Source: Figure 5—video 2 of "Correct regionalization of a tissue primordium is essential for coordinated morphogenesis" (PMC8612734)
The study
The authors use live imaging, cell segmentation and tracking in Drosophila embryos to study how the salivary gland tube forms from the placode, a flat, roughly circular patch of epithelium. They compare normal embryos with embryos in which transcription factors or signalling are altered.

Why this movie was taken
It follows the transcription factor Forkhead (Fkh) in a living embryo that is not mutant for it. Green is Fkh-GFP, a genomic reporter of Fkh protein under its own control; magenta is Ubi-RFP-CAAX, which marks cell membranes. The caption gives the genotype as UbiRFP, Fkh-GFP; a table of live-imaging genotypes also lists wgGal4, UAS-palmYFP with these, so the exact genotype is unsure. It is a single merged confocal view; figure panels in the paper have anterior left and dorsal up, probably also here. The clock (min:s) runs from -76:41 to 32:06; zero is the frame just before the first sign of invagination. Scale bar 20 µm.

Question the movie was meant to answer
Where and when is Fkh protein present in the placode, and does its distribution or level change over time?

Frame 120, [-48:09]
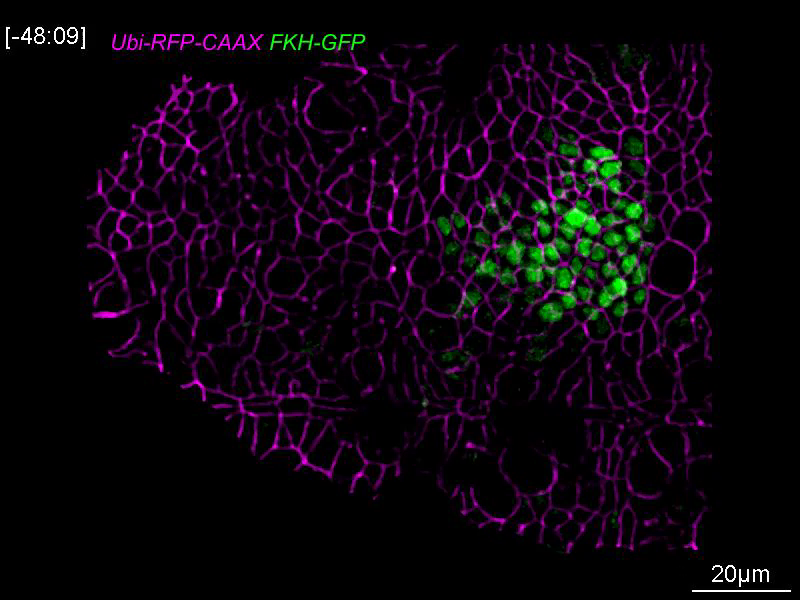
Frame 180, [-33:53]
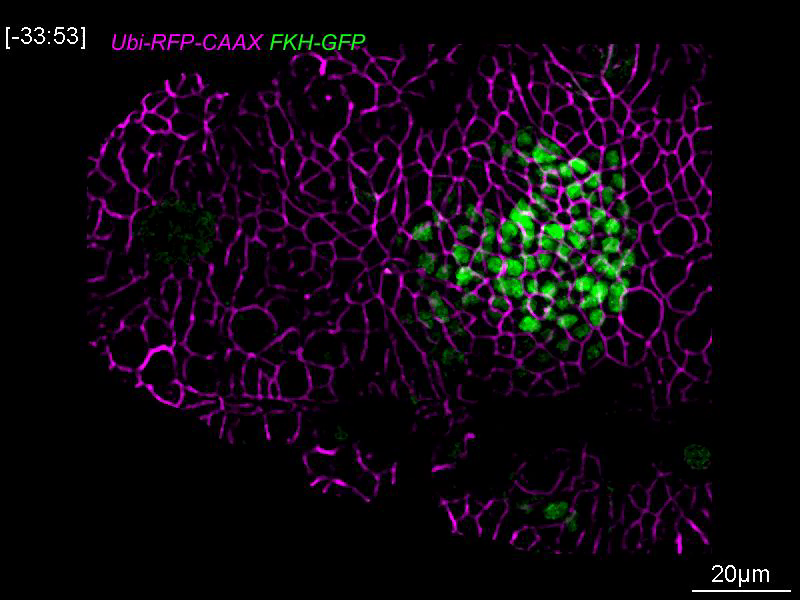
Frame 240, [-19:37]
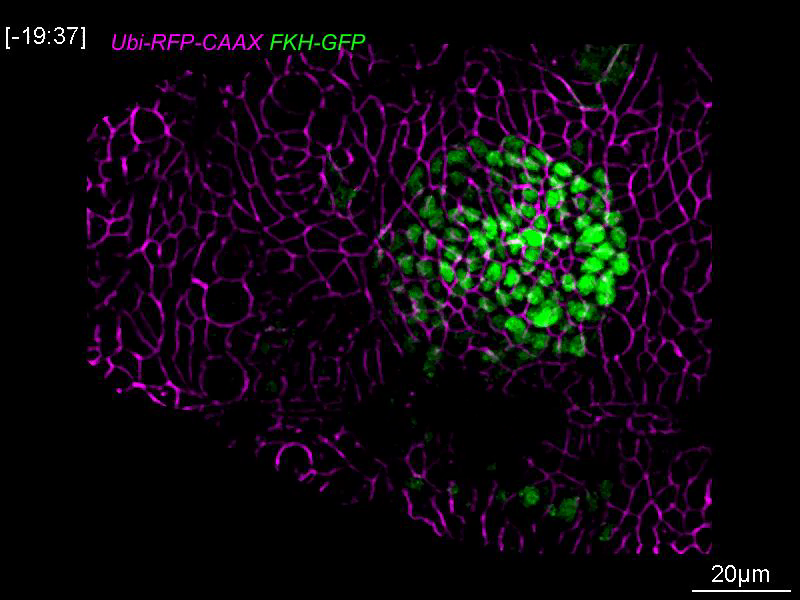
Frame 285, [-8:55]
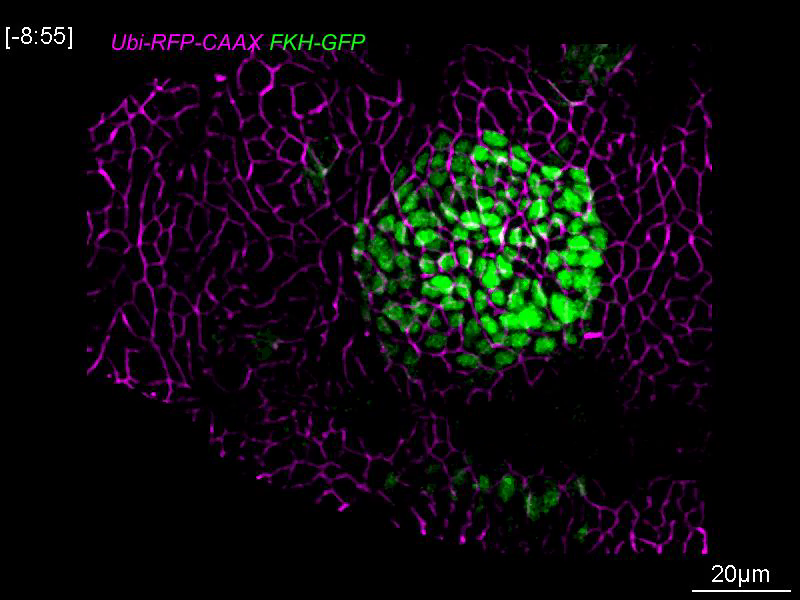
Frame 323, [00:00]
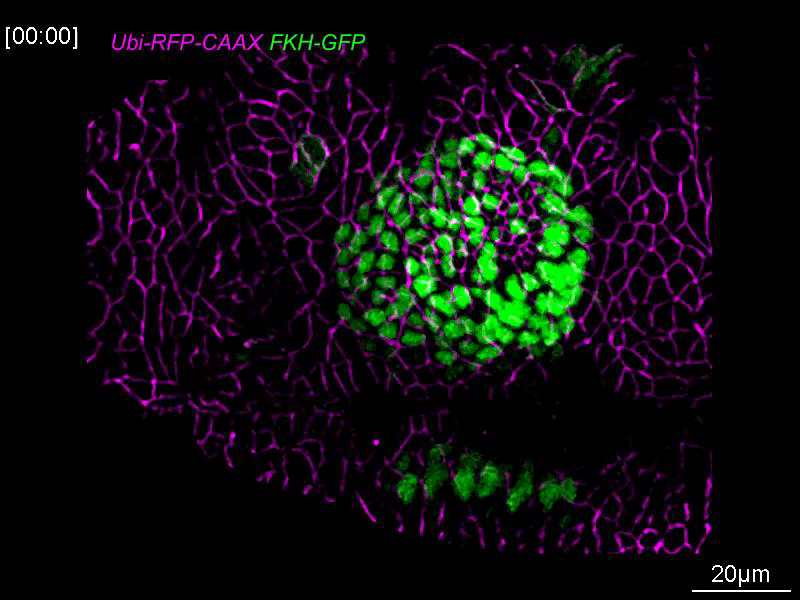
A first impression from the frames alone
Fkh fills the placode through two arms and a late-closing notch, not as a simple radial spread. Seen: until about -30 min the Fkh field is a wedge with a straight posterior edge, a dorsal arm running up that edge and an anterior arm. The cells between the arms are nearly dark. Between about -28 and -18 min an arc of elongated, moderately bright nuclei appears across the notch and the field becomes nearly circular. Known: fixed-tissue work describes Fkh starting near the future pit and spreading radially. Inference: notch cells at a similar distance from the pit as already positive cells switch on later, so a second input, such as a dorsal repressor being relieved or an anterior-posterior cue, may shape the spread. Lateness could also follow from a recent division or from deeper nuclei.

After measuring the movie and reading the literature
Gland regulator spreads unevenly, leaving a late corner
In one fly embryo the gene-control protein Forkhead does not fill the future salivary gland as an even circle: its front upper corner stays dark until about half an hour before folding and then fills, a lopsided shape the paper's own pictures already show.

Forkhead (Fkh) is needed for the placode to constrict and fold, so the order in which cells gain it could matter for tube shape. The first reader saw its field fill through two arms with a late-closing notch.

Untested first: nothing was perturbed, no z-stack exists here and no other movie shows Fkh. Cause and mechanism are open and the sample is one embryo.

The shape is real. Until about -30 min the field is a wedge with a straight posterior edge, dorsal and anterior arms and a dark anterior-dorsal corner, even at high gain. An arc of elongated nuclei then bridges the corner while cells inside it are still dark. In a ring 22-30 um from the back-traced pit, positive area at 40-60 degrees was 0.11 at -30 min, against 0.36 and 0.46 in flanking sectors, and 0.69 by -7 min. The trough survived in 17 of 21 choices of pit position and radius; all 4 failures were in the outermost ring.

The cell-level delay is weaker. At 22-30 um, 5 of 5 unshared anterior-dorsal tracks came on later than the anterior median (-28.5 versus -50.8 min), but p is 0.057, and 0.18 against three dorsal tracks. In a wider ring it is 5 of 6, p = 0.16, and 3 of 10 anterior cells were also late. My earlier, smaller p values counted merged tracks twice. Pit distance still orders onset well overall (rho 0.76).

The corner is probably not special. The wedge is present in the first frames as a posterior strip with an anterior spur, and distance from that early domain explains later onset better than distance from the pit (R2 0.46 versus 0.23, 49 unshared tracks). After that, 6 of 9 anterior-dorsal and 6 of 9 anterior-ventral cells are still later than expected, against 7 of 23 anterior cells. A dorsal repressor is neither needed nor excluded.

Recent division is unlikely: 0 of 7 followed notch cells rounded in views about every 5 min. Nuclei below the section remain possible, though the rise is gradual and a fixed placode shows the wedge with antibody. By eye, 3 of 6 fixed late stage 10 placodes show it and 3 do not clearly.

The paper prints this shape in Figure 5G, G' and J, says Fkh spread 'anteriorly and ventrally' and plots only radial distance. The group's 2018 paper calls the spread radial. What remains is a small refinement: an angular trough and its closing time in one movie. Hand-corrected tracks from more Fkh-GFP embryos, plotted by angle, would settle it.

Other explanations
1) Notch nuclei already positive but below the projected depth. Deciding test (z-stack) cannot be run. For: single view; Methods give nuclear projections of typically 5-16 um, not stated for this video. Against: gradual rise in tracked cells (cell 34: 7, 6, 19, 21, 45, 54, 72, 100), and one of two fixed placodes in Fig 5 supp 1C shows the same wedge with antibody, though also as a flat image. About 0.15.
2) Delay from recent division. Against: 0 of 7 followed notch cells show rounding in views about every 5 min, -73 to -14 min. A brief mitosis between views, or in unfollowed cells, could be missed; tracks 4 and 19 share an earlier cell, which may be a division. About 0.05.
3) A dorsal or other local repressor relieved late. For: Dpp limits the dorsal Scr domain as stated in PMC12043239; the corner keeps a small residual lag. Against: more dorsal cells come on earlier (few cells) and the anterior-ventral flank is also late. Untested; about 0.12.
4) Flow of already-on cells into the gap. Against: the 7 followed cells brighten in place. About 0.03.
5) Simple radial spread with noise. For: rho 0.76, and sector tests on unshared tracks mostly p > 0.05. Against: dark trough in 17 of 21 ring measurements. About 0.05.

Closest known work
Nearest is PMC8612734 (source, opened): same movie; its stills print the notch and its text says anterior and ventral spread. Left as new: a measured angular trough and its closing time in this one movie.
PMC6089598 (opened): Fig 8 supp 1 legend says Fkh starts at the dorsal-posterior corner and 'spreads radially', with a schematic (legend only). Same start; differs in the angular unevenness.
PMC12043239 (opened, passages): mid stage 10 Fkh already spreading; early fkh compared with Toll-receptor stripes and parasegment borders; Dpp affects dorsal Scr expansion. No angular timing in the passages read.
PMC5338918 (opened, passages): Fkh and apical constriction; no onset pattern found.
Myat and Andrew 2000 not opened; known only as cited.

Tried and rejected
Linking back from t=0 failed near the pit because constricted cells hide their nuclei; started at -14.3 min. My first sector p values counted merged tracks twice; removing them lost nominal significance at threshold 40. The claim that dorsal cells share the small lag rested on 8 tracks, only 2 unshared, and is withdrawn. No significant anterior-dorsal delay at 16-22 um. Display gain, repeats and the frame 251 change checked. The Dpp literature search gave no directly relevant primary paper.

